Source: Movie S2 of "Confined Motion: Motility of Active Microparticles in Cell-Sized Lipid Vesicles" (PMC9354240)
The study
The authors enclose coacervate microdroplets (about 1.2 µm across, made of two oppositely charged amyloses, with the enzyme catalase attached to their surface) in giant unilamellar vesicles (GUVs, cell-sized lipid compartments). They track the droplets to test how fuel, vesicle size and droplet concentration relate to their motion. There are no living cells.

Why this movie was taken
It is the with-fuel example, paired with a no-fuel movie (Movie S1). The fuel is hydrogen peroxide, 3.4%, which catalase breaks down into water and oxygen. Single-panel bright-field view; the large ring is the GUV. A coacervate initially near the vesicle centre is tracked in XY only; the red number 6 appears to be the tracking software's label, and the thin red-orange line its path. Other small objects are not individually identified. The printed clock runs from 0.0 to 26.4 s, 133 frames, 0.2 s apart. Scale bar 15 µm.

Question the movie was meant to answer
How does a catalase-coated coacervate inside a GUV move when hydrogen peroxide is present?

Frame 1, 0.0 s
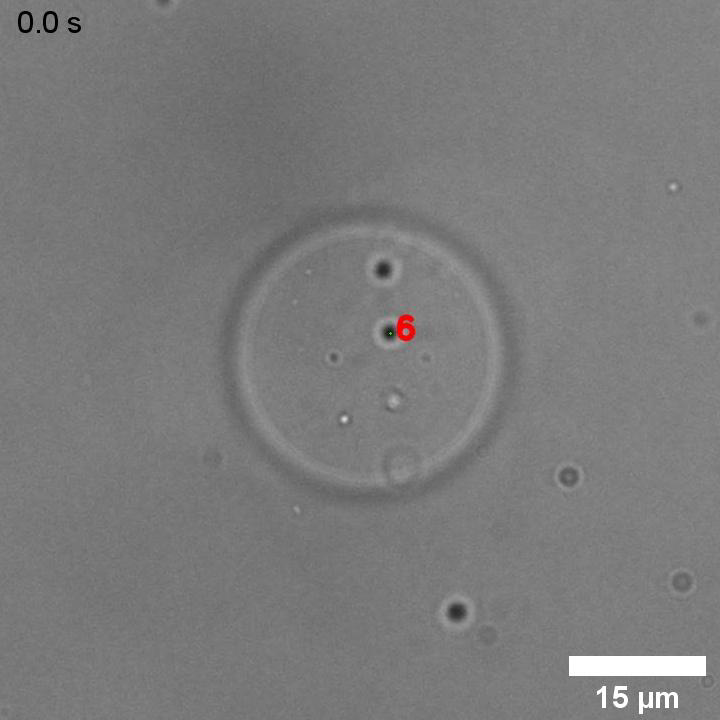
This is a minimal synthetic cell: a giant vesicle about 28 µm across, whose lipid membrane holds a small, water-filled compartment containing enzyme-coated droplets. Each coacervate forms when two oppositely charged amyloses attract and condense into a polymer-rich droplet, and catalase on its surface splits hydrogen peroxide into water and oxygen. Peroxide crosses lipid bilayers by simple diffusion, at a rate that depends on the lipids [PMC8753180], so fuel can be present inside while the droplets stay trapped.

A droplet of this size is always jostled by water molecules; at about 1.2 µm, it should diffuse at roughly 0.3–0.4 µm²/s in a water-like medium. If catalysis is uneven around its surface, the reaction could add a net push, which rotation would keep redirecting. The experiment asks whether fuelled motion exceeds thermal wandering, and how the membrane limits it.

At the start, the vesicle is intact and round, and the tracked coacervate lies about 3.5 µm from its centre, well clear of the wall in this plane; its height is unknown. Another dark, similar-sized body sits nearer the membrane, and fainter or brighter ones probably lie at other depths, though their identities are unconfirmed. No bubbles are evident. A single frame cannot reveal propulsion, so activity remains untested.

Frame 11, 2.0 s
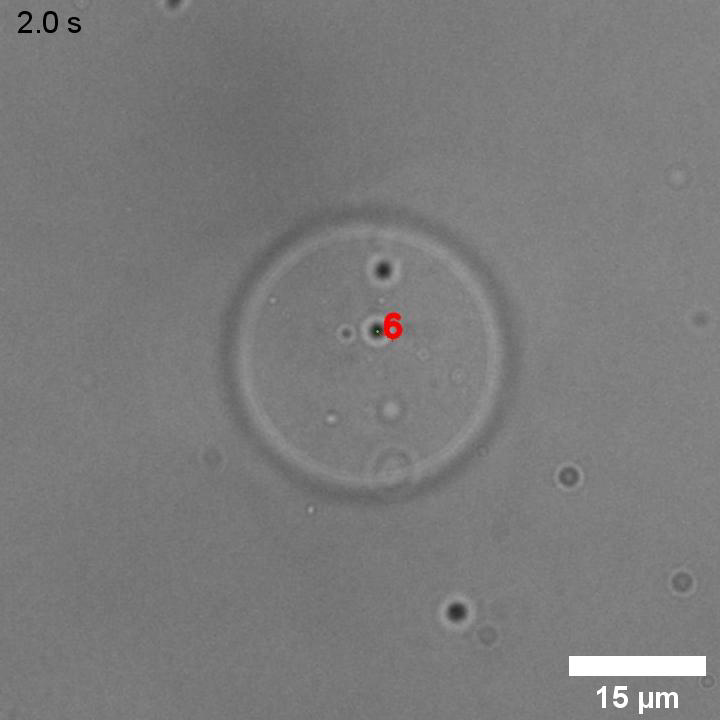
The coacervate is wandering, with no clear evidence yet of steady propulsion. It jitters back and forth for about 1.6 s, ending only about 0.4 µm from where it began, then moves roughly 1 µm sideways in the last 0.4 s. Its net displacement is about 1.3 µm, while diffusion alone at the rate estimated earlier would typically give about 1.6 µm in 2 s. The late step could be a brief catalytic push, but thermal kicks can produce one that large.

The similar dark body nearer the membrane, by contrast, stays put, as does another outside the vesicle. This rules out appreciable stage drift and suggests that the first is held, probably against membrane or glass, rather than freely suspended. A fainter, apparently smaller body moves about 3 µm and halves its projected distance from the tracked coacervate; faster diffusion of a smaller particle could explain this without attraction. The vesicle remains round, and the coacervate does not reach its visible edge.

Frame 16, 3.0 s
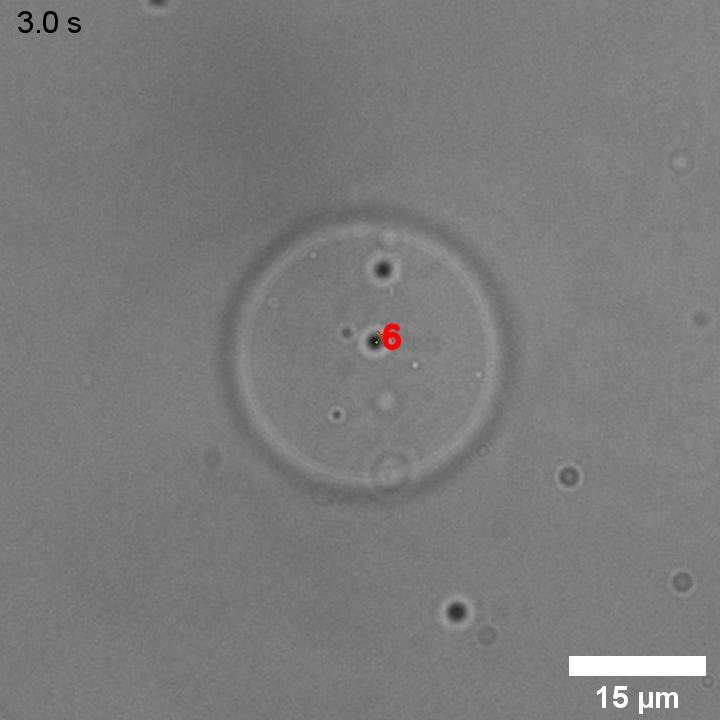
The coacervate keeps wandering, and its earlier sideways step does not become a sustained run. It barely moves at first, shifts about 0.7 µm toward the vesicle's middle, pauses for roughly 0.4 s, then shifts another 0.6 µm in much the same direction. Its net displacement is about 1.2 µm, close to the diffusion estimate for 1 s. In water, a sphere this size should take about a second to lose its orientation, so a fixed catalytic push should last across several frames; the pause gives little sign of one, although a weak push could be hidden by thermal kicks.

The smaller neighbour comes within about 2.8 µm, then separates to about 3.3 µm, weakening any idea of lasting attraction. Another small body lower in the vesicle turns from bright to dark, probably by diffusing through the focal plane, a reminder that the XY track misses vertical motion. The body near the membrane remains fixed, and no bubbles are evident.

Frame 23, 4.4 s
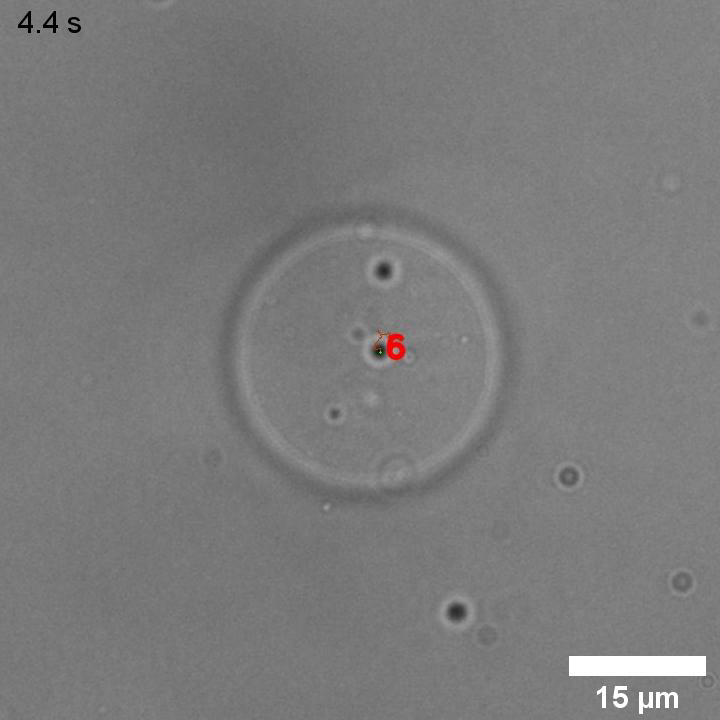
The coacervate still moves in short, turning steps that do not require propulsion. It shifts about 0.5 µm almost at once, lingers for several tenths of a second, then moves about 0.5 µm sideways before turning back toward its earlier heading. This adds roughly 1.2 µm net in 1.4 s, against about 1.4 µm expected from diffusion. Since the start it has covered about 2.2 µm, where diffusion would typically give 2.5 µm. Catalysis may be running, but a weak or evenly distributed reaction would give little net push.

The droplet is now about 1.3 µm from the vesicle's projected centre, so the wall in this plane is unlikely to be steering it. At the rim, a faint body shifts nearly 3 µm along the membrane, mostly one way. It may be diffusing beside the bilayer or carried by local flow, and its identity is unknown. The smaller neighbour briefly comes within about 2.3 µm, then separates and blurs, again without lasting attraction.

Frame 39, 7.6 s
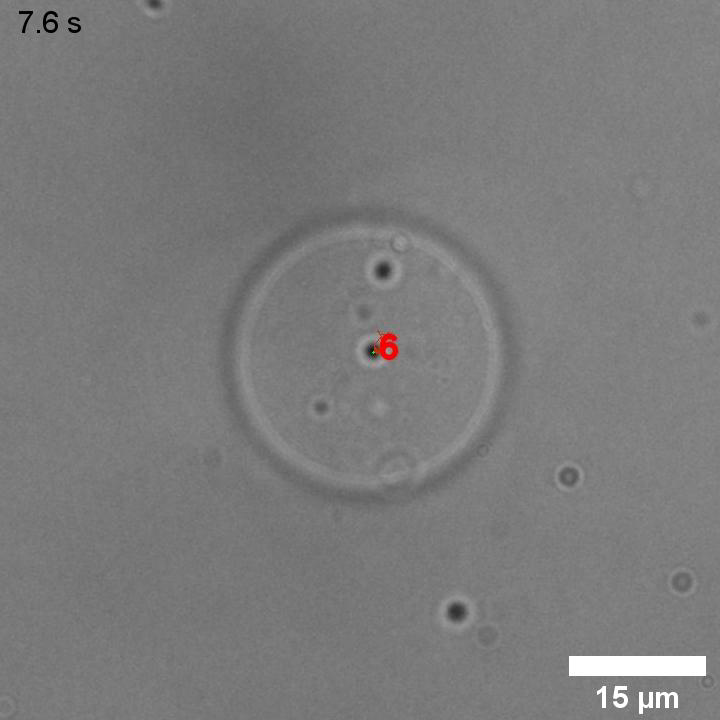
The coacervate now hovers rather than travels, which argues against a strong steady push in this plane. It reverses several times within a patch about 0.7 µm wide, ending about 0.75 µm from where it was 3.2 s ago; free diffusion would typically give about 2.1 µm. Chance could bring a droplet back that close about once in nine times, but staying in so small a patch throughout is far too tight for free wandering at the water-like rate. Over this stretch its mobility is well below the 0.3–0.4 µm²/s estimate. Drag near a surface or a brief weak contact could do this; neither is visible. The droplet now lies under 1 µm from the vesicle's projected centre, where a dense droplet would settle in a rounded vesicle, though its height is unknown and this is only a guess.

Other bodies roam more: one lower in the vesicle strays about 2 µm and partly returns, while the faint neighbour drifts off to about 4.5 µm. A bright body, probably the one seen at the rim, passes within about 1.5 µm of the fixed dark body and then moves back toward the edge. If it is the same one, it is not confined to the visible rim, though it may still follow the bilayer's curve at another depth.

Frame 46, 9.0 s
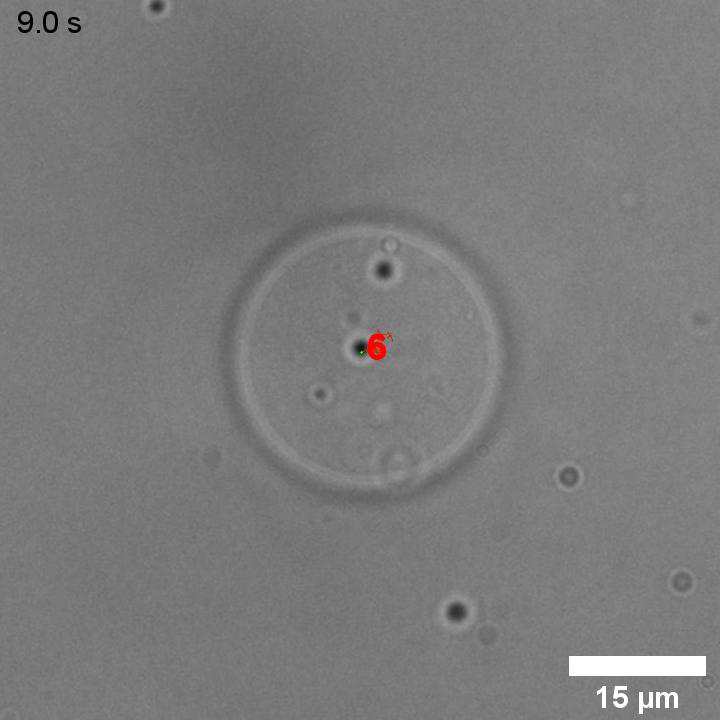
The coacervate leaves the patch where it hovered, so whatever slowed it there was not a lasting trap. It stays put for about 0.4 s, shifts roughly 0.65 µm by 8.4 s, pauses, then adds about 0.7 µm in much the same direction. Its net move of about 1.4 µm in 1.4 s matches the diffusion estimate. The aligned steps could reflect a modest catalytic push, but such a short run also arises by chance. It now lies about 1.3 µm from the vesicle's projected centre, still far from the visible rim.

Flow could also carry several bodies together. From 8.0 to 8.6 s, the faint neighbour and the lower dark body shift the same way as the coacervate, but both then turn back while it continues. This argues against a steady current sweeping all three, though a brief or local flow remains possible. The body beside the membrane stays fixed, and no bubbles are evident.

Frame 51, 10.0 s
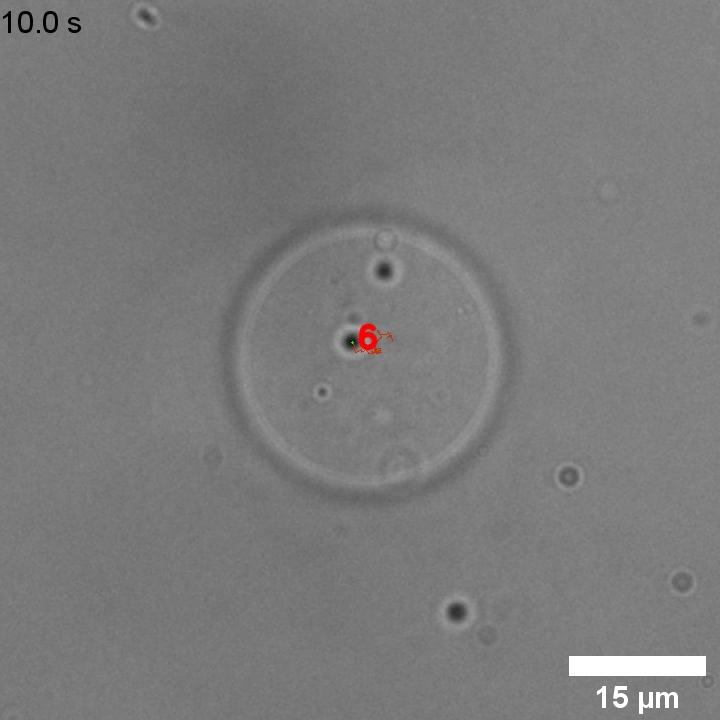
The coacervate keeps drifting away from its starting point, but at a pace thermal motion can explain. It barely moves for 0.2 s, shifts about 0.7 µm along its previous heading in the next 0.2 s, then turns and moves roughly 0.7 µm at an angle to it. The net move, about 1.3 µm in 1 s, is close to the diffusion estimate. Over 10 s it has moved about 4.4 µm, against a typical 3.7 µm. A weak catalytic contribution could hide in that small excess, but so could chance.

From 9.2 to 9.6 s, the faint neighbour and the lower small body again move the same way as the coacervate. The lower body then reverses by nearly 2 µm and the neighbour also turns back, so a brief flow is possible but a steady current remains unlikely. The neighbour comes within about 2.4 µm before separating slightly, with no contact. The coacervate is now about 2.4 µm from the vesicle's projected centre, still far from the visible wall.

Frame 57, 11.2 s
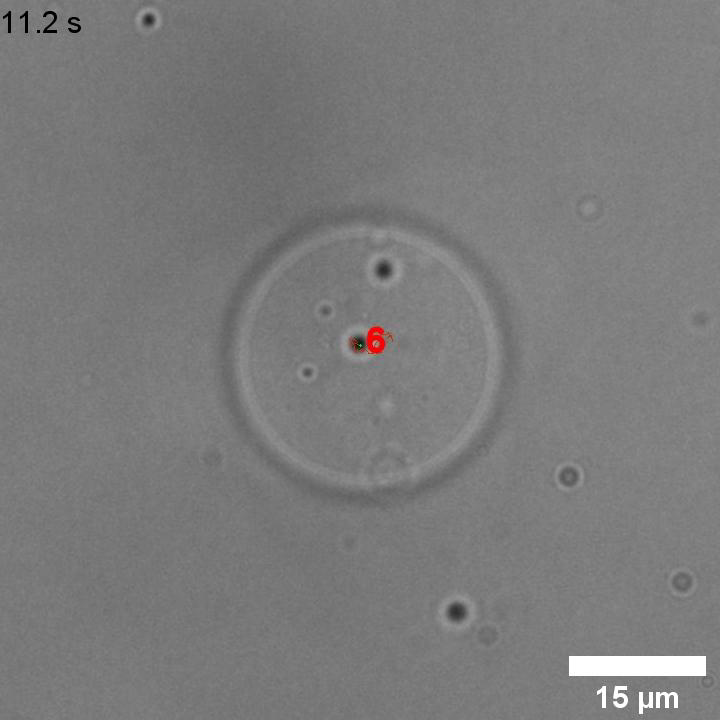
The coacervate's outward drift ends and it doubles back, as thermal wandering readily allows. It jitters for about 0.6 s, with steps up to roughly 0.8 µm, then moves back toward its start in two shifts separated by a brief lull. Its net move is about 0.9 µm in 1.2 s, against the roughly 1.3 µm expected from diffusion, and its distance from the start falls to about 3.6 µm. The small excess seen at 10 s has therefore disappeared. A turning catalytic push could also reverse course, but nothing here requires one.

Between 10.4 and 11.0 s, the faint neighbour and the lower small body move broadly the opposite way from the coacervate. This weakens the idea of one flow carrying all three, although fluid can recirculate inside a closed vesicle. The neighbour separates from about 2.4 to 5.3 µm, again showing no lasting attraction, and its sharpening outline suggests that it also changes height.

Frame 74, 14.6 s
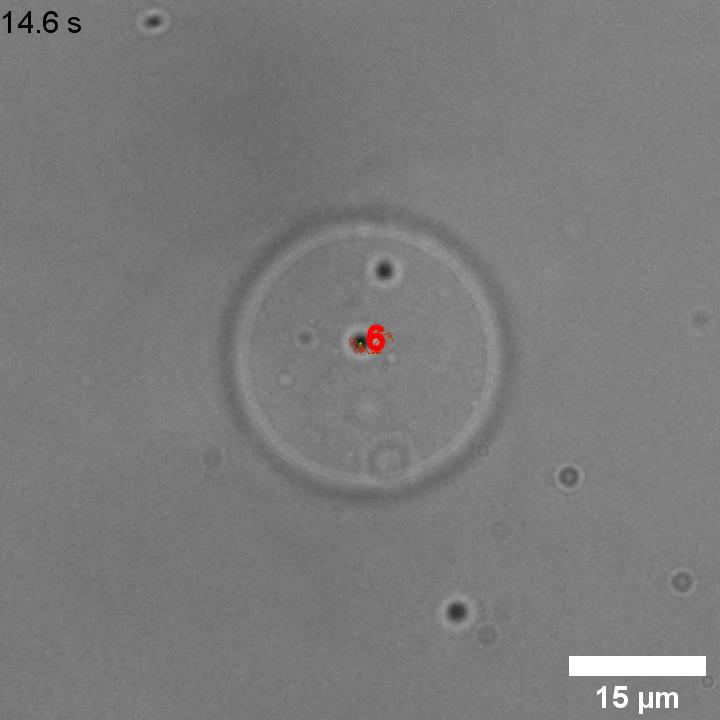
The coacervate wanders within a patch about 1 µm wide and makes almost no net progress, which is hard to square with a strong, lasting push. It moves roughly 0.7 µm, takes a sideways shift of similar size between 12.4 and 12.8 s, then creeps back to within about 0.2 µm of where it was 3.4 s earlier. Free diffusion would typically give about 2.2 µm, and at the water-like rate would seldom keep a droplet in so small a patch for so long. This is its second hover, so a real, temporary loss of mobility is now more likely than chance alone. It also stays evenly dark while smaller bodies change focus, so it probably keeps a steady height, perhaps near the lower membrane, where drag would slow it. A rapidly turning push is not excluded.

The lower small body first moves the same way, then also reverses and turns from dark to bright, ending about 2.5 µm away. The faint neighbour travels about 3.6 µm without clearly following that reversal, so a shared flow remains unproven. The vesicle stays round, and no bubbles are evident.

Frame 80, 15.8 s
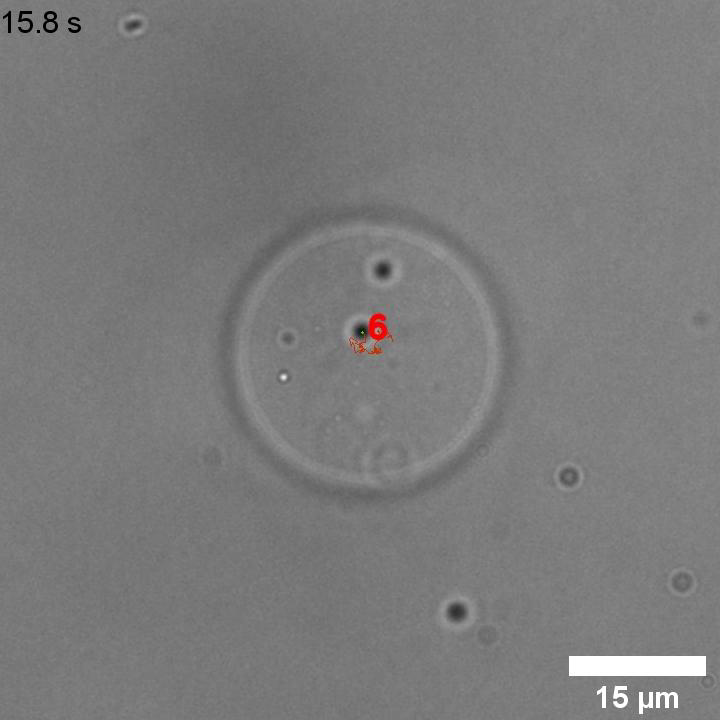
The coacervate breaks out of its second hover with one quick shift, so it was not permanently stuck there. It moves no more than about 0.5 µm between frames until 15.4 s, then shifts roughly 0.8 µm within 0.2 s and another 0.3 µm by 15.8 s. Its net move, about 1.2 µm in 1.2 s, is close to the 1.3 µm expected from diffusion. At the estimated rate, a single step that large should occur by chance about once in ten frames, so a brief catalytic push is possible but not required. The droplet is now about 2.8 µm from the vesicle's projected centre, still far from the visible wall.

The faint neighbour drifts about 2 µm in a different direction, which gives no support for one flow carrying both. The small body that turned pale earlier, nearer the side, fades and then flashes bright. It does not visibly grow, so it is probably a particle crossing focus rather than an expanding oxygen bubble.

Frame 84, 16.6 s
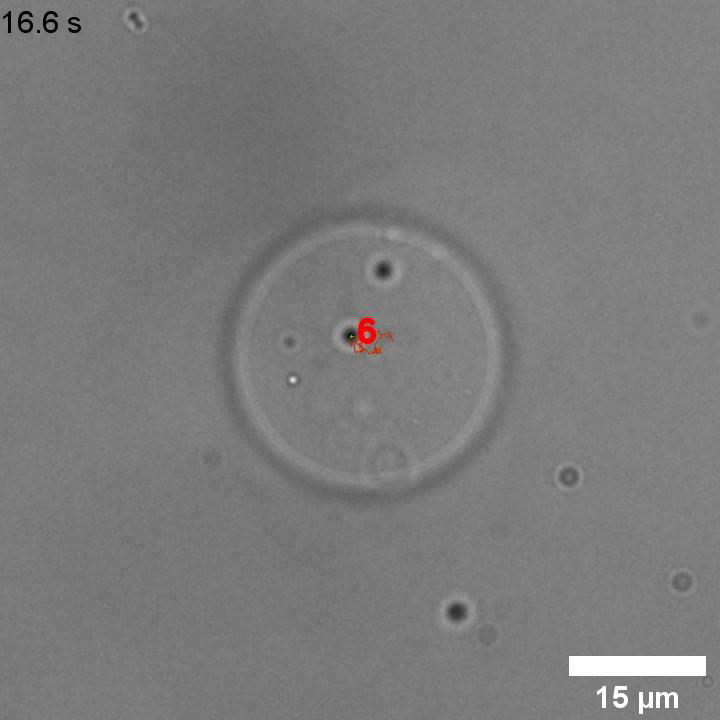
The coacervate keeps wandering, and its quick step at the end of the last interval does not grow into a run. It shifts about 0.3 µm, turns back by roughly 0.5 µm, then moves sideways in two aligned steps totalling about 1.2 µm in 0.4 s. Diffusion would exceed that final distance roughly once in 13 such intervals, so a brief catalytic push is possible but not required. The net move is about 1.2 µm in 0.8 s, against about 1.1 µm expected. The droplet is now about 4.3 µm from its start, where diffusion would typically give 4.8 µm.

From 16.0 to 16.2 s, two smaller bodies nearer the side make steps of nearly 1 µm in much the same direction as the coacervate, while the fixed body stays still. A momentary flow inside the vesicle could do this, but they part immediately: the bright one moves opposite to the coacervate, so no sustained current carries all three. The bright body does not visibly grow, again favouring a particle over an oxygen bubble.

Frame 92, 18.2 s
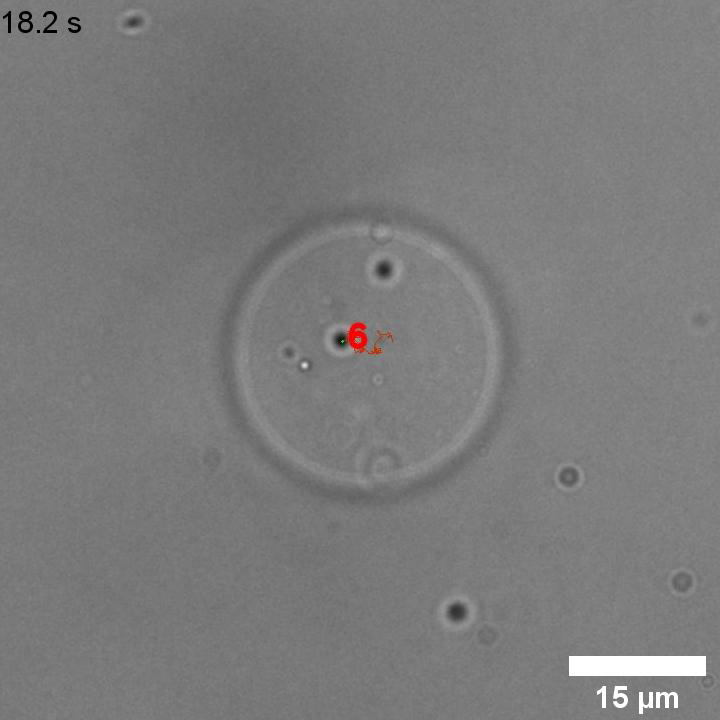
The coacervate bends into a drift that keeps roughly one heading for a second, though thermal motion can still explain it. It first shifts about 0.6 µm one way, then turns and moves a similar distance sideways; from 17.2 s it covers about 1.3 µm, nearly half of it in one step between 17.6 and 17.8 s. That is close to the 1.2 µm expected from diffusion in 1 s; a weak catalytic push might align such steps, but one short, uneven run cannot show it. Its total distance from the start is now about 5.4 µm, against a typical 5 µm.

The bright body moves about 2 µm and nears both the coacervate and the grey body beside it. Between 17.6 and 18.0 s it travels opposite to the coacervate, again arguing against one shared current, and no contact follows. It dims and brightens without growing, so still resembles a particle crossing focus.

Outside the vesicle, an elongated body, apparently two joined droplets, tips end-on at 17.2 s and then turns by nearly a right angle within about 0.8 s, showing how quickly thermal rotation could redirect a fixed push on a micrometre-sized object.

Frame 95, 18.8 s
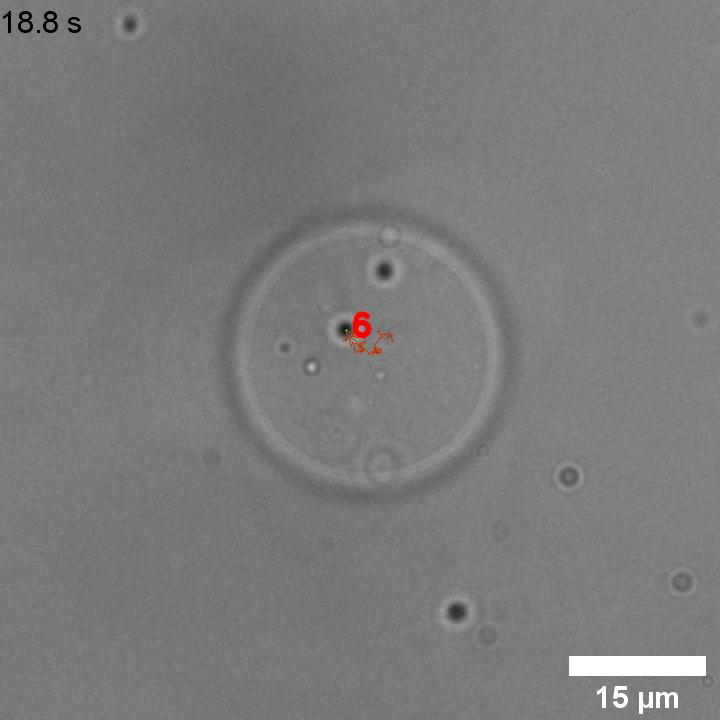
The coacervate ends its drift: it turns and moves in two kicks of roughly 0.8 and 0.7 µm, the first by 18.4 s and the second after 18.6 s, with little motion between them. A steady push should not fade so far for 0.2 s, although a thermal kick could cancel one. The net move, about 1.2 µm in 0.6 s, exceeds the 0.9 µm expected from diffusion, but chance would give that about one time in five. The droplet is now about 4.9 µm from its start, close to the typical 5.1 µm.

In the last 0.2 s, the bright, grey and lower small bodies all move broadly the same way as the coacervate, while the fixed body stays put. A brief flow inside the vesicle is therefore plausible, and that second kick need not be self-propulsion. Their earlier steps disagreed, however, so one shared step could also be coincidence.

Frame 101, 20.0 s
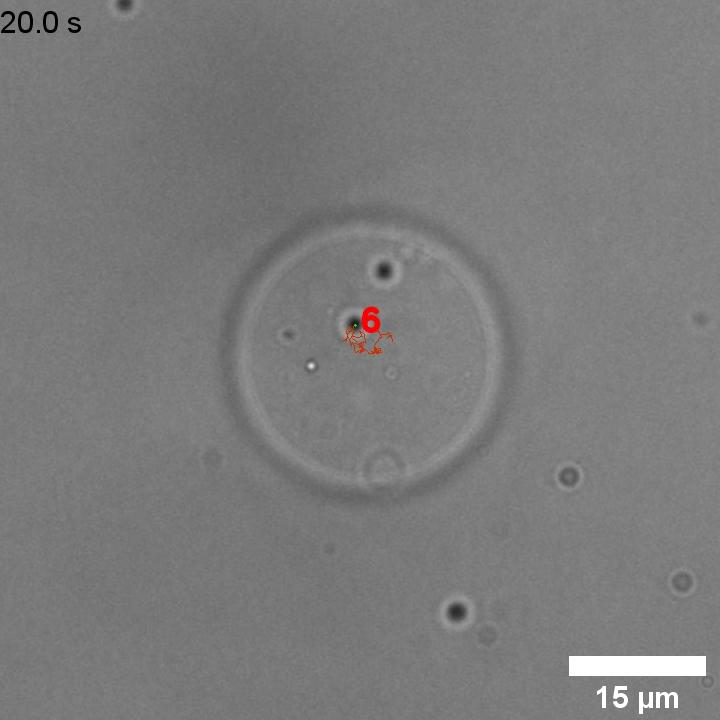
The coacervate keeps wandering without sustained propulsion, now moving partly back toward its start. It takes two steps of roughly 0.6 µm, one by 19.0 s and the other after 19.6 s, with slower creeping between. Diffusion should produce steps that long about once in three or four frames. The net move is about 1.2 µm in 1.2 s, against 1.3 µm expected, and the droplet is now about 4.0 µm from its origin, against a typical 5.3 µm.

The brief shared flow considered earlier does not persist. During the second step the bright body barely moves and the grey one shifts slightly the other way, so that step has no visible sign of a common current.

A faint body at the rim slides nearly 3 µm along the membrane, mostly one way, while another at the opposite rim stays nearly still. This favours individual diffusion or a local flow over circulation carrying everything along the membrane.

